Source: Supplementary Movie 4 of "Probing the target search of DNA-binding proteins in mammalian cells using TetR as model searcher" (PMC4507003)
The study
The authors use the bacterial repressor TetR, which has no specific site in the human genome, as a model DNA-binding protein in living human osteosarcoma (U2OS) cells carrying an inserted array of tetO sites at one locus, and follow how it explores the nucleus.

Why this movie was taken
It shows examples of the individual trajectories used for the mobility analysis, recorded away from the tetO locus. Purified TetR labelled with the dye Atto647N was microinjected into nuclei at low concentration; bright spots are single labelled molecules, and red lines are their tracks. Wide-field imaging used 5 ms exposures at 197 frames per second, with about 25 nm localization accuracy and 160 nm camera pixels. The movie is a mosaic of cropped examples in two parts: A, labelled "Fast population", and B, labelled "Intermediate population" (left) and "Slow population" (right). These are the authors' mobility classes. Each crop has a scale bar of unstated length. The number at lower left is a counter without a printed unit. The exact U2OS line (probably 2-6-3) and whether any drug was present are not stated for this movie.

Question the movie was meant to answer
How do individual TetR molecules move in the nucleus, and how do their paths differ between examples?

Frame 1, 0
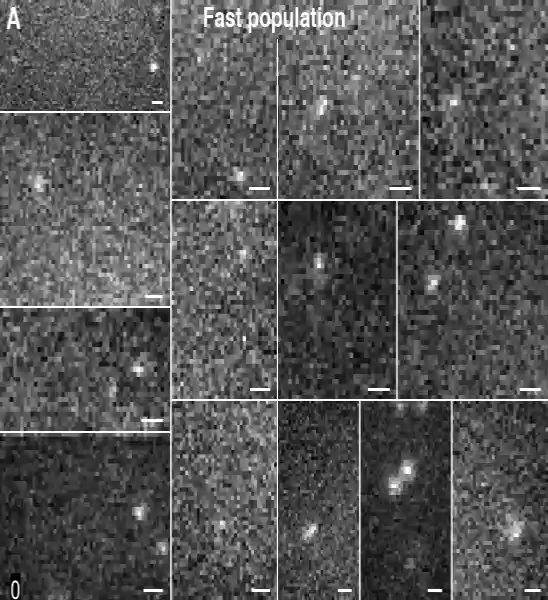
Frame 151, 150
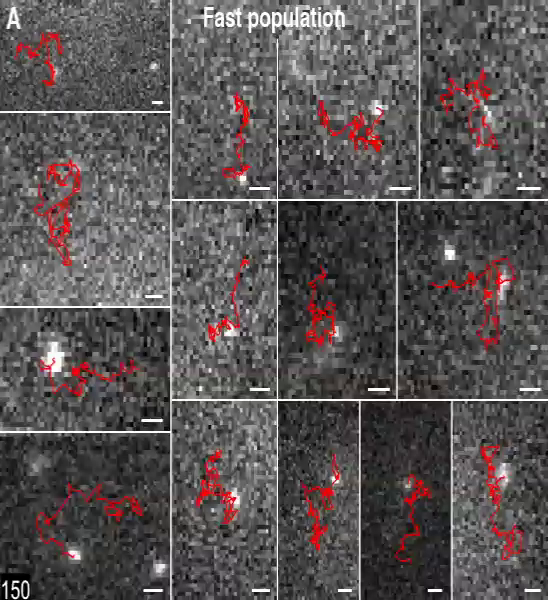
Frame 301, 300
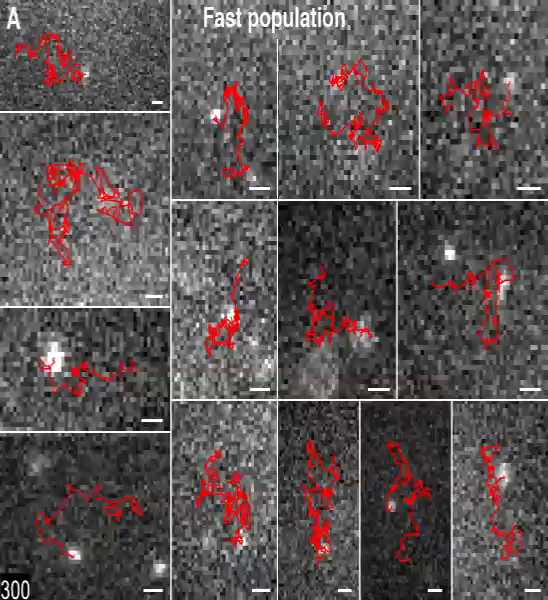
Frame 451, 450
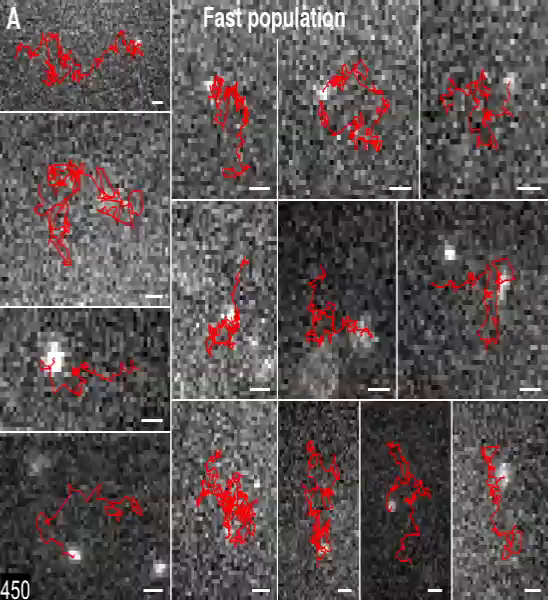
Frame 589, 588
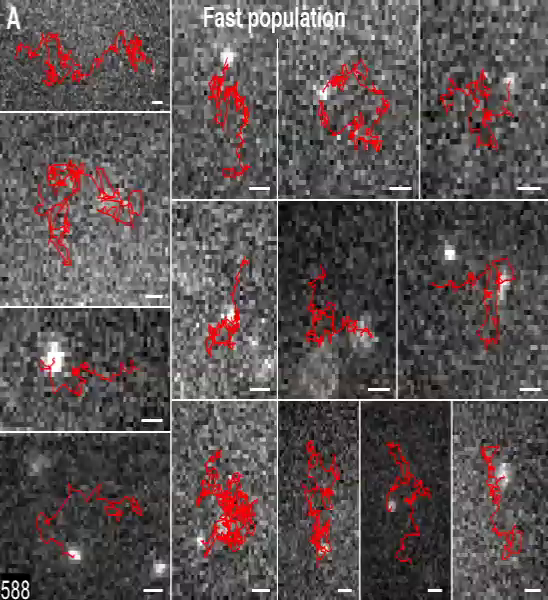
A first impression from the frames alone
A fast TetR makes a tight stop inside an otherwise extended path, then leaves again. Frames: the track runs about 2 µm with little overlap by count 34. It then fills a compact knot roughly 0.3 µm across before 68 and moves away until its record ends near 96. Established: nonspecific DNA contacts can briefly halt a searcher. Inference: the knot is about as small as the slow-class patches, so it is a candidate for brief capture and release within one fast track, which the notes say was not seen. If counts are frames, the stop lasts under about 0.17 s. Chance reversals or a poorly localized bright spot could make the same knot.

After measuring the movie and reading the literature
Short slow spell in a fast TetR track
One of fourteen fast-labelled TetR molecules lingers in a patch about 0.3 µm wide for roughly 80 ms and moves off, but it is less still than the binding stops the authors already report, and chance could produce the same patch.

The tests needed first: capture would require full-rate coordinates and matched tracks with DNA binding blocked. Neither was available or run. The tests that were run mostly go against calling this a stop.

A searching protein should diffuse, touch DNA briefly and leave. Does one fast-class TetR track show such a touch? The slow spell is there in the named crop. The spot lingers at the knot from frame 41 to 57, then moves off; the crop freezes after frame 97. The knot is about 0.3 by 0.2 µm after correcting for the stretched display. The counter is the camera frame, because Movie 7's first trajectory becomes static at 627, matching the 3.1 s trace of Fig. 3a. The spell is about 80 ms.

Fits ignoring red pixels give two-frame steps of 0.167 µm rms inside and 0.294 outside; D falls from about 2-3 to 0.35 µm²/s. The molecule slows but does not stand still: its image is broad and displaced at frames 47-49, and only four sampled positions, frames 51-57, are nearly still.

Positive controls set the scale. Nine-position spread (Rg) is 0.04-0.08 µm in 5 of 5 slow crops and about 0.03-0.08 at the published binding times of one Movie 7 track. The knot gives 0.132.

Chance is a serious rival. Single-speed walks contain an equally tight nine-position window in 3-8% of cases and a five-position one in 40-55%; the slowest eight-step stretch is matched in 9-19%. I then scanned all 14 fast crops: 4 of 14, including this one, have a window at least this tight, and 3 of the other 13 have a less probable one. Those three suggest that some fast tracks really are heterogeneous, but this crop is not the strongest case. The source's own simulated single-speed walks show similar knots and dips.

I favour fluctuation or briefly slower diffusion (about 65%) over capture and release (about 30%). Slowing is seen; DNA binding as its cause is untested.

Either way the phenomenon is published. The source paper reports such switches in about half of tracks longer than 0.5 s, with a decay rate of 6.7 per s, and shows repeated capture and release within one track. This track, about 0.49 s, probably fell just under that cut (inference). The finding is one weak, unflagged example of its own paper's main result.

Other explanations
1. Brief nonspecific DNA contact and release, about 30%. For: fits the paper's ~150 ms time constant; frames 51-57 nearly still. Against: D 0.35 µm²/s (2-frame data) is far above the plotted ~0.02 threshold (16-frame window). No DNA label and no matched Dox or tetO track, so binding is untested.
2. Localization or mask artefact, about 5%. For: red line hides the spot centre; fit error 0.02-0.05 µm per axis; alternate frames not decoded. Against: raw light sits at the knot, and the same masked fit gives tight values in 5 of 5 slow crops.
3. Link to another molecule: not tested beyond following the spot by eye; the broad dim image at 47-49 leaves a small chance.
4. Drift, focus or repeated frames: images change on every kept frame to 97; spot width resembles that in frames 61-85. Unlikely.

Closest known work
PMC4507003 (source, opened): nearest; same protein, imaging and event type, with longer tracks, a statistical threshold and 353 events. Nothing of substance is left as new beyond one unflagged example.
PMC4095940 (opened in passages): c-Myc and P-TEFb tracking in U2OS nuclei, local exploration versus trapping; different proteins, 10 ms exposures.
PMC7426816 (opened in passages): millisecond p53 contacts on nonspecific DNA in vitro; similar brief contact, not in cells.
PMC4608688 (not opened; abstract only): ignoring localization noise causes false detection of switching.

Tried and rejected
A centroid tracker was pushed off by the red overlay and replaced by a fit ignoring red pixels. Minimum nine-point D is too noisy: 60-65% of single-D walks match it. Reading the count as milliseconds was rejected. Tests still missing: full 197 Hz coordinates (only alternate frames decoded), a hidden Markov fit (49 positions), and tracking in Dox or tetO nuclei of Movie 3.

